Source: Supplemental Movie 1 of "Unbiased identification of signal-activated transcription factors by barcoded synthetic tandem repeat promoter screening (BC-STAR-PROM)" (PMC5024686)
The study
The authors built a library of luciferase reporters driven by synthetic promoters of repeated random DNA, used it to look for transcription factors that respond to drugs acting on actin and microtubules, then followed chosen reporters in single living cells.

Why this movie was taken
To follow one reporter in growing cells without any drug. Human U2OS cells were transiently transfected 24 h earlier with plasmid 2961, whose promoter contains a binding motif for serum response factor (SRF), and seeded at low density in 20% serum. Grey is bright field; red is luciferase bioluminescence, reporting promoter activity. Single field, 20X objective, one frame every 15 min for about 54 h. The movie legend says recording began 16 h after seeding, to avoid effects of the medium change. No clock or scale bar is visible.

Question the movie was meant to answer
How does the luciferase signal in individual cells behave over time as the cells grow and divide?

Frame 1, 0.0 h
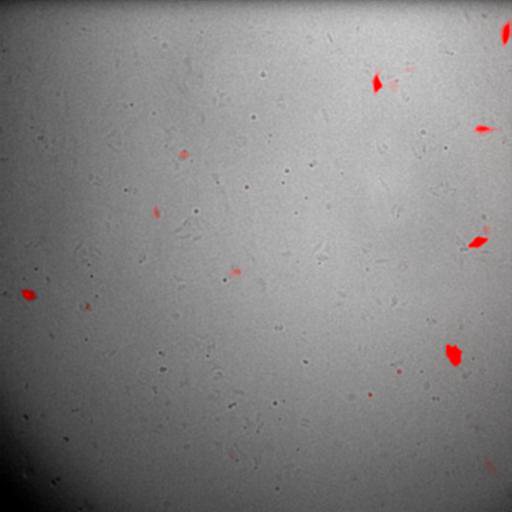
These U2OS osteosarcoma cells carry a plasmid whose promoter contains an SRF-binding motif driving luciferase. From other work, SRF responds to serum by two routes: Rho-driven actin assembly uses up actin monomers and frees the coactivator MRTF to enter the nucleus, while ERK signalling activates the TCF cofactors. Luciferase turns over within hours in many cells, so its light follows recent promoter output with a lag, though it also depends on luciferin, ATP and oxygen. With serum present and no drug added, the experiment asks whether each cell holds its output steady or varies it as it moves, grows and divides.

At the start, the cells are sparse, and only a minority emit detectable light. About six shine strongly, several others are faint, and many flat, spread cells visible in bright field give none. Uneven plasmid uptake probably explains much of this spread, but differences in SRF activity could contribute, and one frame cannot separate them. Signal fills angular or spindle-shaped outlines, as expected of enzyme in the cell body of attached cells; the brightest look saturated, so their levels cannot be ranked. Small dark round bodies are probably debris or detached cells, and a few coincide with weak light. No division can be judged yet.

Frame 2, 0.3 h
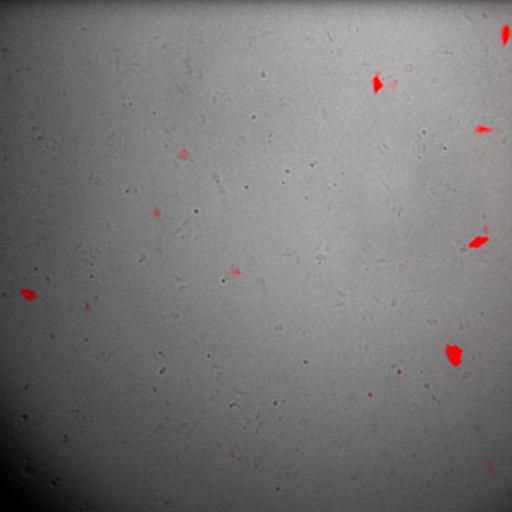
Reporter output in these cells is essentially unchanged over 15 minutes: the same cells emit, the faint ones stay faint, and no dark cell has switched on. That is expected even if SRF activity is shifting, because a new burst of transcription must still be translated into enzyme, and luciferase with a lifetime of hours would lose only a small fraction of its light in one interval. The steadiness therefore says little yet about the promoter, and in the saturated cells small changes would be hidden anyway.

The luminous cells also keep their places and angular outlines, consistent with firm attachment and slow migration. The isolated bright cell at the far left looks slightly longer and less intense at its centre, perhaps because it is spreading and thinning the enzyme over more area, but one frame cannot separate this from noise. No luminous cell has rounded up or divided.

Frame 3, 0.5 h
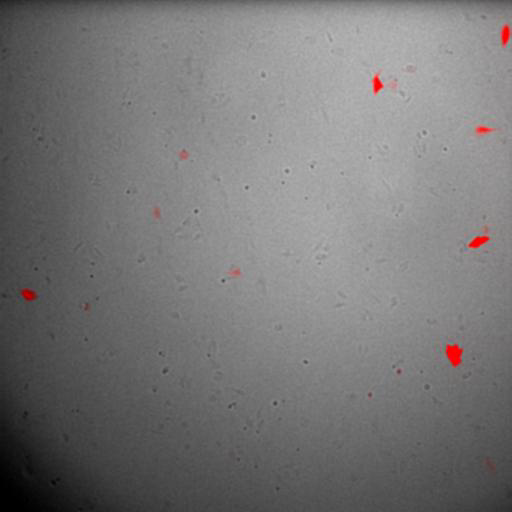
Reporter output again holds steady: the same U2OS cells emit, at about the same strength, and no dark cell has joined them. Half an hour is still short compared with an enzyme lifetime of hours, so this fits either constant SRF-driven transcription or modest changes that the existing luciferase pool smooths out. The three faint cells near the centre are more informative than the saturated ones, because a rise or fall would show in them, and they have neither brightened nor dimmed beyond frame-to-frame noise.

The isolated bright cell at the far left is compact again, which weakens my earlier suggestion that it was spreading and thinning its enzyme; a brief shape fluctuation or noise is more likely. The luminous cells remain attached and almost stationary, and none has rounded up or divided. The outlines of unlit cells alter slightly, perhaps from edge movement, but a small focus change could do the same.

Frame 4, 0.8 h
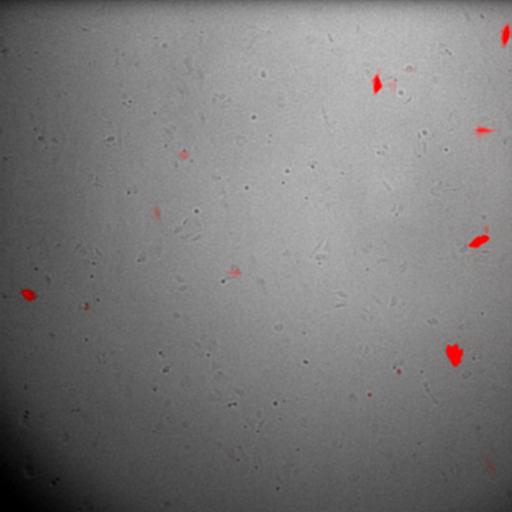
SRF-driven output is still steady in most of these U2OS cells: the same cells emit, the three faint ones near the centre match their earlier level, and no dark cell has switched on. The bright spindle at the right edge, below the upper-right pair, may be an exception, having lost about 14% of its light since 0.3 h while its outline changed little; it needs to keep falling before it counts. With the other cells holding, this argues against any rapid, field-wide loss or surge of light, including one caused by luciferin supply, but slower promoter changes would still be buffered by the enzyme pool.

The clearest difference is in shape. The bright angular cell in the upper right has drawn in the corner facing its faint neighbour and now looks more spindle-like, while that neighbour has become narrower and slightly paler. Both probably reflect ordinary edge retraction, driven by actin turnover and adhesion, which redistributes enzyme without any change in transcription. Since the far-left cell's similar shift reversed within one frame, this one needs to persist before it counts. No luminous cell has rounded up or divided.

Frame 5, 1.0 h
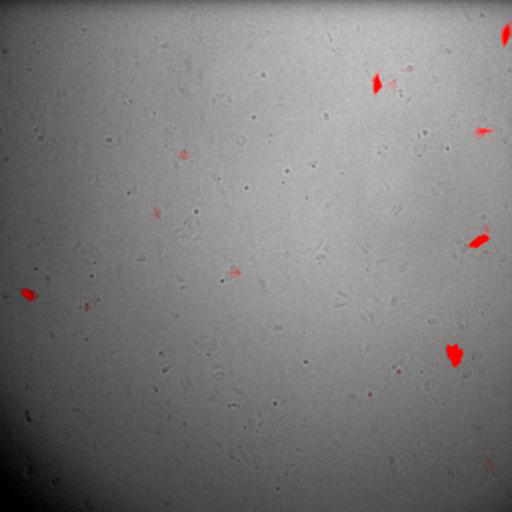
Two unlit U2OS cells show candidate divisions. Below and to the left of the bright spindle-shaped cell, a thin, elongated outline has been replaced at the same spot by a compact oval body with a bright rim. In mitosis, cells dismantle much of their adhesion and build a contractile actin cortex while osmotic pressure rises, which can round a flat cell within one 15-minute interval. Detachment, death or a drifting cell would look similar, so two daughters respreading there would be the test. The second candidate lies just beside that bright cell's faint neighbour: a compact body at 0.8 h has become two small touching bodies, probably at cytokinesis. Neither emits detectable light, so they cannot show how the reporter behaves through division.

SRF reporter output is holding in most cells, including the three faint central ones. The bright cell at the right edge is the exception: it has now lost about a fifth of its light since 0.3 h, more than noise, so its luciferase is probably decaying faster than it is made. The bright spindle-shaped cell keeps its narrower form, supporting a real edge retraction, whereas its faint neighbour has shortened again, so that elongation was transient.

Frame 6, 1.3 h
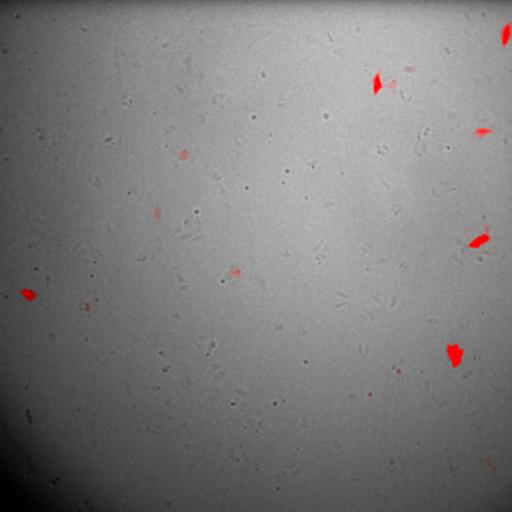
The unlit U2OS cell that rounded up below the bright spindle-shaped cell has become more nearly spherical, going from an oval to an almost circular body with a bright rim at the same spot. This strengthens the mitosis reading: rising cortical tension and internal pressure would pull a cell toward a sphere before the chromosomes separate. No cleavage furrow or pair of daughters is visible, so a dying or detaching cell still fits. Another unlit cell, just below the bright cell at the right-hand side, has newly contracted to a compact dark body and is a further candidate. The two small bodies beside the spindle's faint neighbour have lengthened and spread, as daughters do.

SRF reporter output holds in most cells, including the three faint central ones, but the bright right-edge cell keeps dimming, by about a quarter since 0.3 h. A steady loss over an hour in one cell while the others hold points to a fall in its own luciferase synthesis rather than in luciferin. The bright spindle-shaped cell shows a clearer thin extension at its upper tip, probably a protrusion or a retraction fibre, while its body stays in place.

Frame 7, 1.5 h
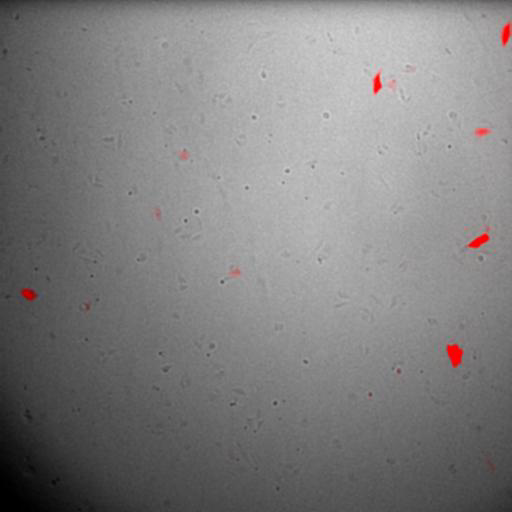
Another unlit U2OS cell appears to have rounded up, this time left of centre beside an older dark round body: an elongated profile has contracted into a compact, dark sphere at the same spot within 15 minutes. Mitotic entry, with its loss of adhesion and rising cortical tension, could do this, but so could shrinkage in a dying cell or a loose body turning on end. The result is small and dark like the bodies I called debris or detached cells, so it is a weaker candidate than the first.

That first candidate, below the bright spindle-shaped cell, remains spherical with a bright rim and shows no furrow. Staying round for about half an hour fits mitosis, which in many human cells takes roughly an hour, but does not exclude death.

SRF reporter output is now drifting apart between cells. The bright right-edge cell has lost about a third of its light since 0.3 h, and the leftmost of the three faint central cells has also dimmed by nearly a third, while the other two hold. Unequal loss in neighbouring cells suggests that these two have slowed luciferase synthesis. No luminous cell has rounded up.

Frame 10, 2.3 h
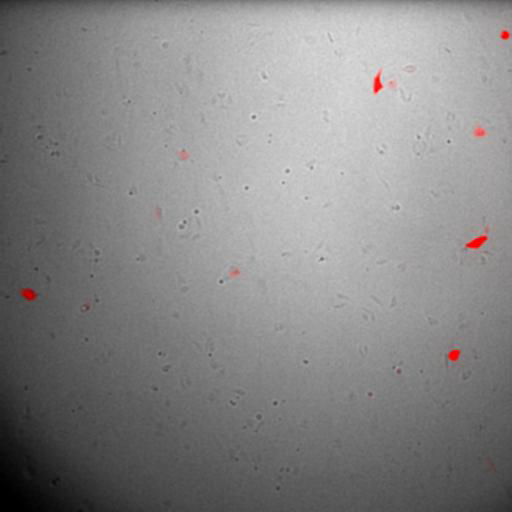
Two luminous U2OS cells have rounded up, the first in this movie: the bright cell at the upper right edge and the large angular cell at the lower right pulled in to compact bodies between 2.0 and 2.3 h. Mitotic entry is likely, as adhesions disassemble and the actin cortex tightens, though death or detachment remains possible. Both still shine strongly, so luciferase was kept through rounding; saturation hides any change in total output. Mitosis usually silences most transcription, but existing enzyme would mask that at first.

The first unlit candidate did divide: the sphere became two touching bodies by 1.8 h, which flattened by 2.3 h as the daughters readhered, ruling out death. The unlit cell below the bright right-hand cell also became a pair, at 2.0 h. Left of centre, the small dark sphere did not divide: it persists, and a separate flat cell rounded up against it at 2.0 h to make the close pair.

Reporter output keeps falling in single cells. The right-edge cell has lost around 40% since 0.3 h and the leftmost faint central cell about 40%, while the other two faint cells hold.

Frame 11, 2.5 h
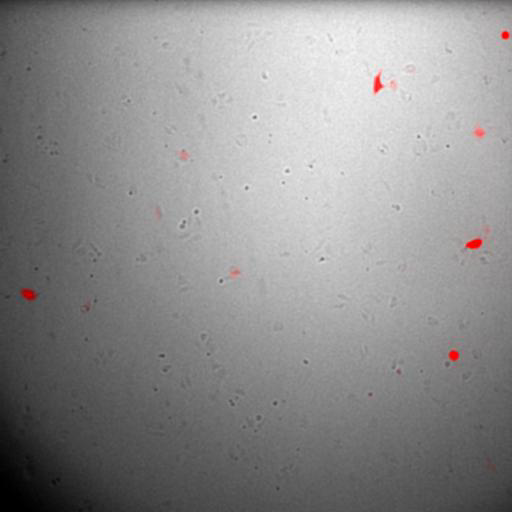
The two luminous U2OS cells that pulled in by 2.3 h have completed rounding: the lower-right cell has gone from a slightly angular body to an almost perfect disc, and the one at the upper right edge is also circular. Smooth, symmetric rounding without fragmentation favours mitosis, with a uniformly tense actin cortex working against internal pressure, but neither shows a furrow or paired daughters, so death or detachment is not excluded. An unlit cell touching the lower-right one has rounded up as well.

A third bright cell, at the right-hand side between those two, has withdrawn its pointed end and shortened from a spindle to an oval. This could be early mitotic rounding or simply tail retraction by a moving cell; continued contraction to a sphere would favour mitosis.

All three remain saturated, so their luciferase persists but any change in SRF-driven output is hidden. The bright spindle-shaped cell looks slightly paler, but the bright-field background rose around it, so I do not read this as falling promoter activity. The right-edge cell and the leftmost faint central cell stay dim, well below their starting light, while the other two faint cells are unchanged.

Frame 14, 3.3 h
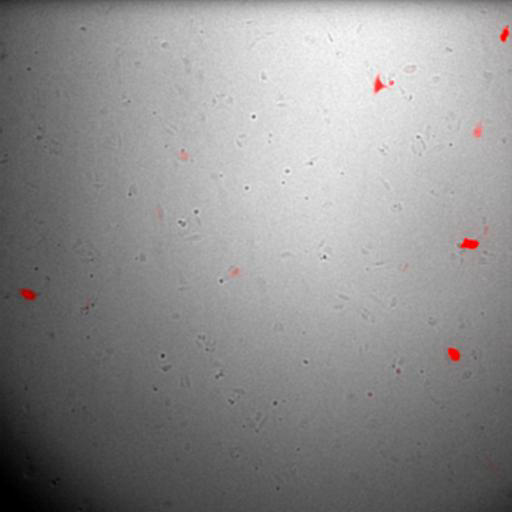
Both rounded luminous U2OS cells are now elongating in place, which strongly favours mitosis over death. They stayed nearly circular until 2.8 h, became oval by 3.0 h, and by 3.3 h the upper-right one looks two-lobed while the lower one is a longer oval. This fits anaphase spindle elongation and early furrowing after roughly 45 minutes of rounding, though two separate daughters are not yet resolved. Luciferase persists throughout; saturation hides its amount.

The third bright cell has spread into a broad, ragged-edged shape, so its earlier shortening was tail retraction, not mitotic rounding. The unlit cell touching the lower-right one separated into two by 2.8 h and then flattened, as daughters do.

The faint neighbour of the bright spindle-shaped cell has shrunk to a small, more intense spot. Its enzyme is probably concentrated by contraction rather than newly made; mitotic rounding or dying shrinkage could explain this. The right-edge cell has now lost half its light since 0.3 h, so about three hours is a rough upper limit for its enzyme half-life. The leftmost faint central cell has halved too, while the other two are only slightly weaker.

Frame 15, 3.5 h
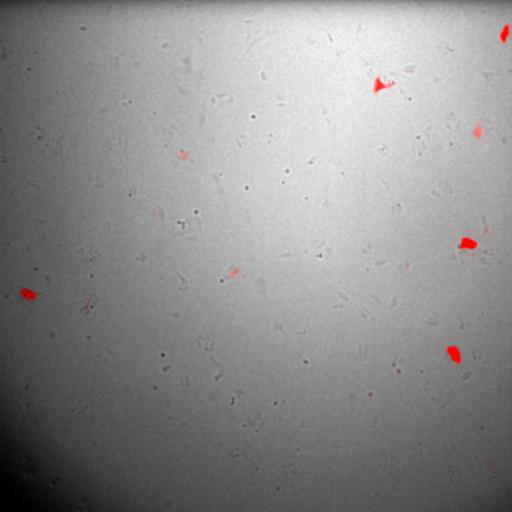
The two luminous U2OS cells that were elongating are now probably finishing division and beginning to readhere. Each has lengthened again within 15 minutes. The lower-right one has lost its smooth oval outline for a larger, angular shape with a slight notch, and the upper-right one has become longer and tapered. After anaphase, relaxing cortical tension and rebuilt adhesions let daughters flatten. Neither pair is resolved, though: the upper cell's two lobes are actually less distinct, so touching daughters could be merged by saturated signal. Strong light persists, but it cannot show whether the SRF reporter has restarted.

The small, intense neighbour of the bright spindle-shaped cell has become two or more dimmer spots reaching toward that cell. Cytokinesis would explain this, with enzyme shared between daughters, but blebbing or fragmentation in a dying cell would too; flattening daughters would decide it. Its dimming need not mean lower transcription.

The right-edge cell and the leftmost faint central cell, which have not visibly divided, are at half their 0.3 h light or less, so a reporter can run down without mitosis. The other two faint central cells are only slightly weaker.

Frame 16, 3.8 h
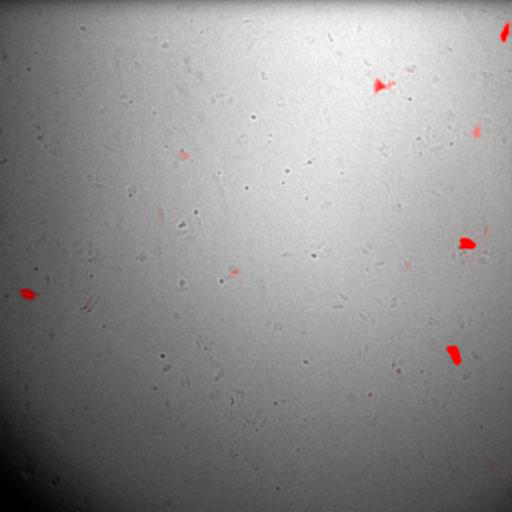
The two luminous U2OS cells that rounded are still spreading after their probable divisions. The lower-right one has lost its notch and lengthened into a straight-sided wedge, and the upper-right one has extended further along its axis. Renewed adhesion and actin-driven spreading would produce this, but I still cannot resolve two daughters in either, because touching cells would merge in the saturated signal.

The small neighbour of the bright spindle-shaped cell has gone from separate spots to a smoother, paler strand toward that cell. This leans toward flattening rather than fragmentation, though its daughters are not distinct. The bright cell itself has withdrawn its upper tip and looks triangular, and it has lost about 30% of its light since 2.5 h, so its SRF-driven output is probably falling.

A nearly dark cell at the right, lower left of the third bright cell, has begun to emit. It was traceable at 3.3 h, brightens while other cells fade, and had not rounded up, so this looks like new promoter activity without a recent division.

An unlit, elongated cell left of centre has contracted into a compact body with a bright rim, a new candidate for mitotic entry. The leftmost faint central cell is almost dark.

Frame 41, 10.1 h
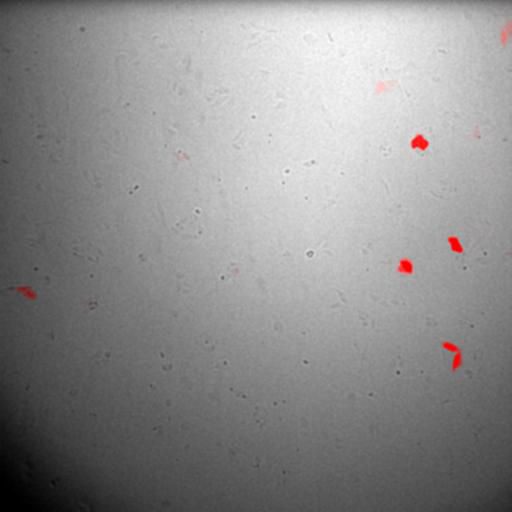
SRF reporter output has diverged sharply between these U2OS cells. The faint cell at the right rose over about three hours to saturation by 6–7 h. Another, in the upper right, was dark at 7.6 h, visible at 7.9 h and near saturation by 8.9 h, an abrupt start that spreading or plasmid loss cannot produce. An unlit cell beside it divided at 4.6 h. In U2OS, transfected plasmid is first expressed 2–5 h after chromosome segregation (PMC8776997), so a daughter that took up plasmid would fit the timing, but a flat cell already lay at the lit spot. Meanwhile the triangular cell, the right-edge cells and the faint central cells faded. Opposite changes in one field argue against luciferin depletion.

The far-left cell divided: it rounded at 5.8–6.3 h, elongated, and by 10.1 h is two lobes lying side by side, whose light is falling. The lower-right cell's two daughters meet at a narrow junction and remain partly saturated, their light having recovered until about 7.4 h before it began to drop. So lit cells keep their reporter through division and decline hours later, at different times. An unlit central cell rounded up by 9.9 h, probably for mitosis.

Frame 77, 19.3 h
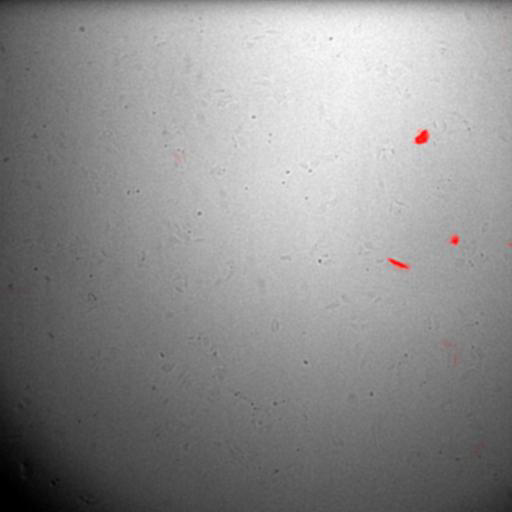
SRF reporter output has fallen in most of these U2OS cells, while a few stay bright. The two daughters of the lower-right cell, still partly saturated at 10.1 h, are now similarly faint. Halving at division cannot explain a loss this late and this large. More likely synthesis slowed and luciferase decayed, at a half-life of roughly two hours, and the sisters' similar decline suggests that they inherited similar plasmid loads or signalling states. The triangular cell, the far-left daughters and the upper-right edge cell are no longer or barely detectable.

The cell that had lit up in the upper right remains bright, so luciferin loss alone cannot account for the fading, though it has passed its peak near 15 h. A weak spot has also strengthened at the right edge, through new synthesis or cell entry.

Of the two bright cells between them, one has contracted to a small spot. The other has divided: it shrank to a compact round body at 17.8–18.3 h, then lengthened within an hour into the thin spindle seen at 19.3 h, as two daughters lying end to end would. They emerge with light that was strong before mitosis and remains so.

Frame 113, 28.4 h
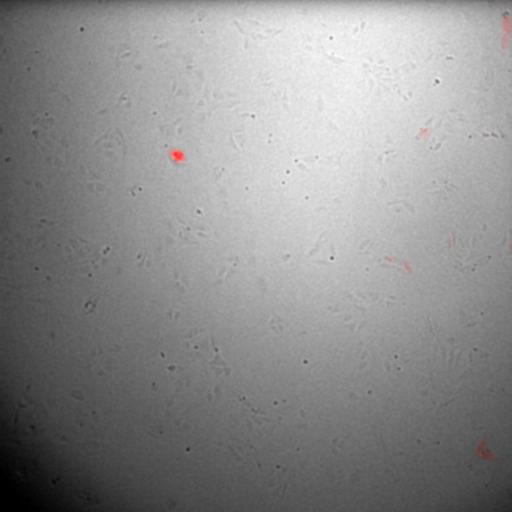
SRF reporter output has switched over between U2OS cells again: the three brightest cells at 19.3 h are now faint, while a cell left of centre that was barely detectable shines most strongly. Its light appeared at 26.6 h and was close to saturating by 28.4 h, too steep for contraction alone, so luciferase is being newly made. It did not round up itself, but an unlit neighbour touching it rounded at 25.4 h and split at 26.1 h; whether that matters is unknown. Weaker rises at the upper-right edge and lower right add to the case against luciferin loss as the main cause of fading, and favour asynchronous pulses of promoter activity.

The former spindle has resolved into two similarly faint bodies lying end to end, its daughters. Its contracted neighbour also divided, becoming two spots at 22.3 h that flattened into a faint strand. The upper-right cell faded just as far without any visible rounding. Loss with and without division, at half-lives of about two to four hours, suggests that synthesis stopped and enzyme decayed, with plasmid dilution as a possible contributor. The lower-right sisters have faded below detection, extending their parallel decline.

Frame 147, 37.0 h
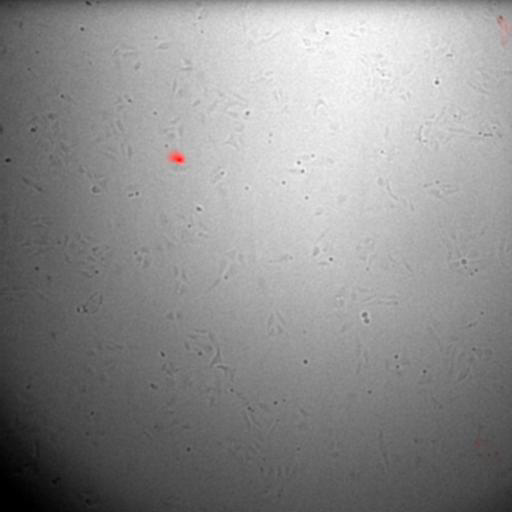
SRF reporter output is now concentrated in one U2OS cell, with most others falling quiet. The cell left of centre reached its peak at about 32 h and has declined only modestly, broadening with its most intense part at one end. Luciferase in other cells here halves in two to four hours, so nine hours of strong light needs continued synthesis. The cell remains compact, with no visible division.

Two dimmer lit cells probably divided meanwhile. At the lower right, one of the pair shrank to a small intense spot at 28.9–29.2 h and respread by about 30 h; at the upper-right edge, the upper of two lit cells rounded at 30.4–31.0 h and lengthened again. Both kept their light through rounding, then paled over the next hours, the lower-right signal to two very faint patches.

The spindle's daughters, the strand-like cell beside them and the once-bright upper-right cell have dropped below detection. No newly lit cell stands out, so plasmid loss and dilution explain this decline as readily as promoter pulses ending.

Unlit cells are still dividing: right of centre, one was round at 36.8 h and became two touching bodies by 37.0 h, probably cytokinesis.

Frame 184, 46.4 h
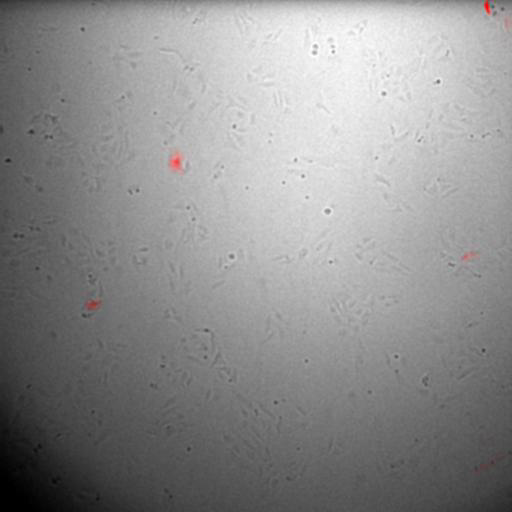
SRF reporter output has reappeared in several U2OS cells while the former leader weakens, so the quiet state at 37.0 h was not a permanent shutdown across the field. The cells started at different times: one on the right at 37.5 h, an intense, narrow cell at the upper-right edge at 43.1 h, and one at the lower left at 43.4 h, each brightening in place over the next few hours. Renewed promoter activity fits this better than plasmid loss, which can only lower output. The cell left of centre is still lit but paler and more diffuse, through spreading, slower synthesis or both.

The right-hand cell shows division clearly: an intense round body at 45.6 h became two spots by 45.9 h, and these paled and lengthened by 46.4 h as the daughters flattened. Both kept luciferase, probably sharing the existing pool. Their fast dimming probably reflects spreading rather than promoter shutoff, and rounding may equally have exaggerated the mother's brightness. Its lineage is untraced.

At the lower right, the older faint patches have almost vanished, and a separate thin, faint strand has appeared beside them, reaching in from the field edge since about 45 h.

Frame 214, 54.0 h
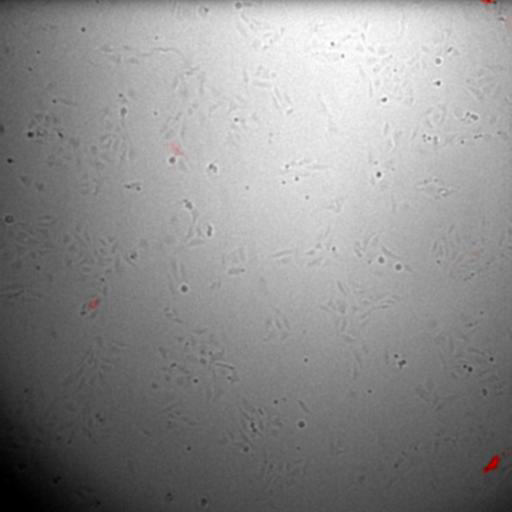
One U2OS cell has strongly switched on its SRF reporter. At the lower right, the faint strand of 46.4 h brightened in place, slowly until about 50 h and then steeply, to an intense cell by 53.2 h. The light rose continuously at that spot, so contraction or arrival of an already bright cell cannot explain it, and new luciferase was made. It began beside, not in, the older patches there, and its lineage is untraced. A faint neighbour further along the strand has not risen with it, so the trigger was not field-wide.

Every other lit cell is falling. The divided cell's daughters on the right have almost faded out, too far for spreading alone, suggesting slowed synthesis and decay. The left-of-centre cell has dropped to a faint patch, halving about every three hours since 48.5 h, and the lower-left cell, brightest near 49 h, has lost more than half. With one cell rising against this, luciferin loss alone does not fit, but plasmid loss could contribute. Two unlit neighbours right of centre rounded up between 53.7 and 54.0 h, probably entering mitosis, so cells still cycle as output fluctuates independently.

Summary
In these U2OS cells, transcription from the SRF-motif promoter makes luciferase, and enzyme decay lets the light fall when synthesis slows. Fading cells halve their light every two to four hours, so output is reported with a lag of hours; plasmid copies and cell shape also matter. Most cells were steady in the first hour, but a right-edge cell was already fading and had lost half its light by 3.3 h. The upper-right edge and lower-right cells rounded by 2.3 h and elongated by 3.3 h. The lower-right one divided; its signal recovered until 7–8 h, split visibly at about 9 h, halved by about 12 h and vanished by about 22 h. The far-left cell divided at about 6 h, and two bright cells at the right at about 18 and 22 h. Other cells switched on: at 3.3 h, abruptly at 7.9 h, at 26.6 h (left of centre, peak about 32 h), at 37.5 h, at 43 h (two cells), and after 46 h at the lower right. Unlit cells kept dividing and formed colonies by 54.0 h.

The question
Luciferase output is not constant in individual cells: it comes in pulses of several hours to about 20 hours, out of step between cells. Light survives rounding and division, and daughters keep it (2.3–10.1, 18–24 and 45.6–46.4 h). Division imposes no immediate switch. Several lineages decline in the hours after dividing, but others fade without visible division, and no onset clearly follows division of the same cell. In the movie of control plasmid 309, lit sites stay above half their own peak for a median of about 24 h, against about 8 h here, so these pulses are shorter. The control still rises and falls, however, and one of its cells lights up at about 42.6 h, so a late start is not specific to SRF. Saturation, overlapping cells and untraced lineages limit all of this.

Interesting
1. The lower-right sisters faded together, starting about five hours after division, and the far-left daughters also declined side by side. They may have inherited similar signalling states or plasmid loads. I am confident of the timing, not the cause. Unsaturated tracking of many sister pairs, with a second constitutive luciferase, would test it.

2. The lower-right cell became intense after 50 hours, brightening in place. Plasmid may persist silently and then fire, but a control cell did the same, so this may belong to transfection. A single-copy integrated reporter with live MRTF localisation would separate these.

3. Two onsets, at 7.9 and 26.6 h, came about 3 h and 0.5 h after an unlit cell divided alongside. Known plasmid entry at mitosis, with expression 2–5 h later in U2OS (PMC8776997), could explain the first if the lit cell is a daughter; contact with a rounding neighbour could alter actin and SRF in the second. Confidence is low, because two cases may be coincidence. Nuclear labelling and lineage tracing would test it.

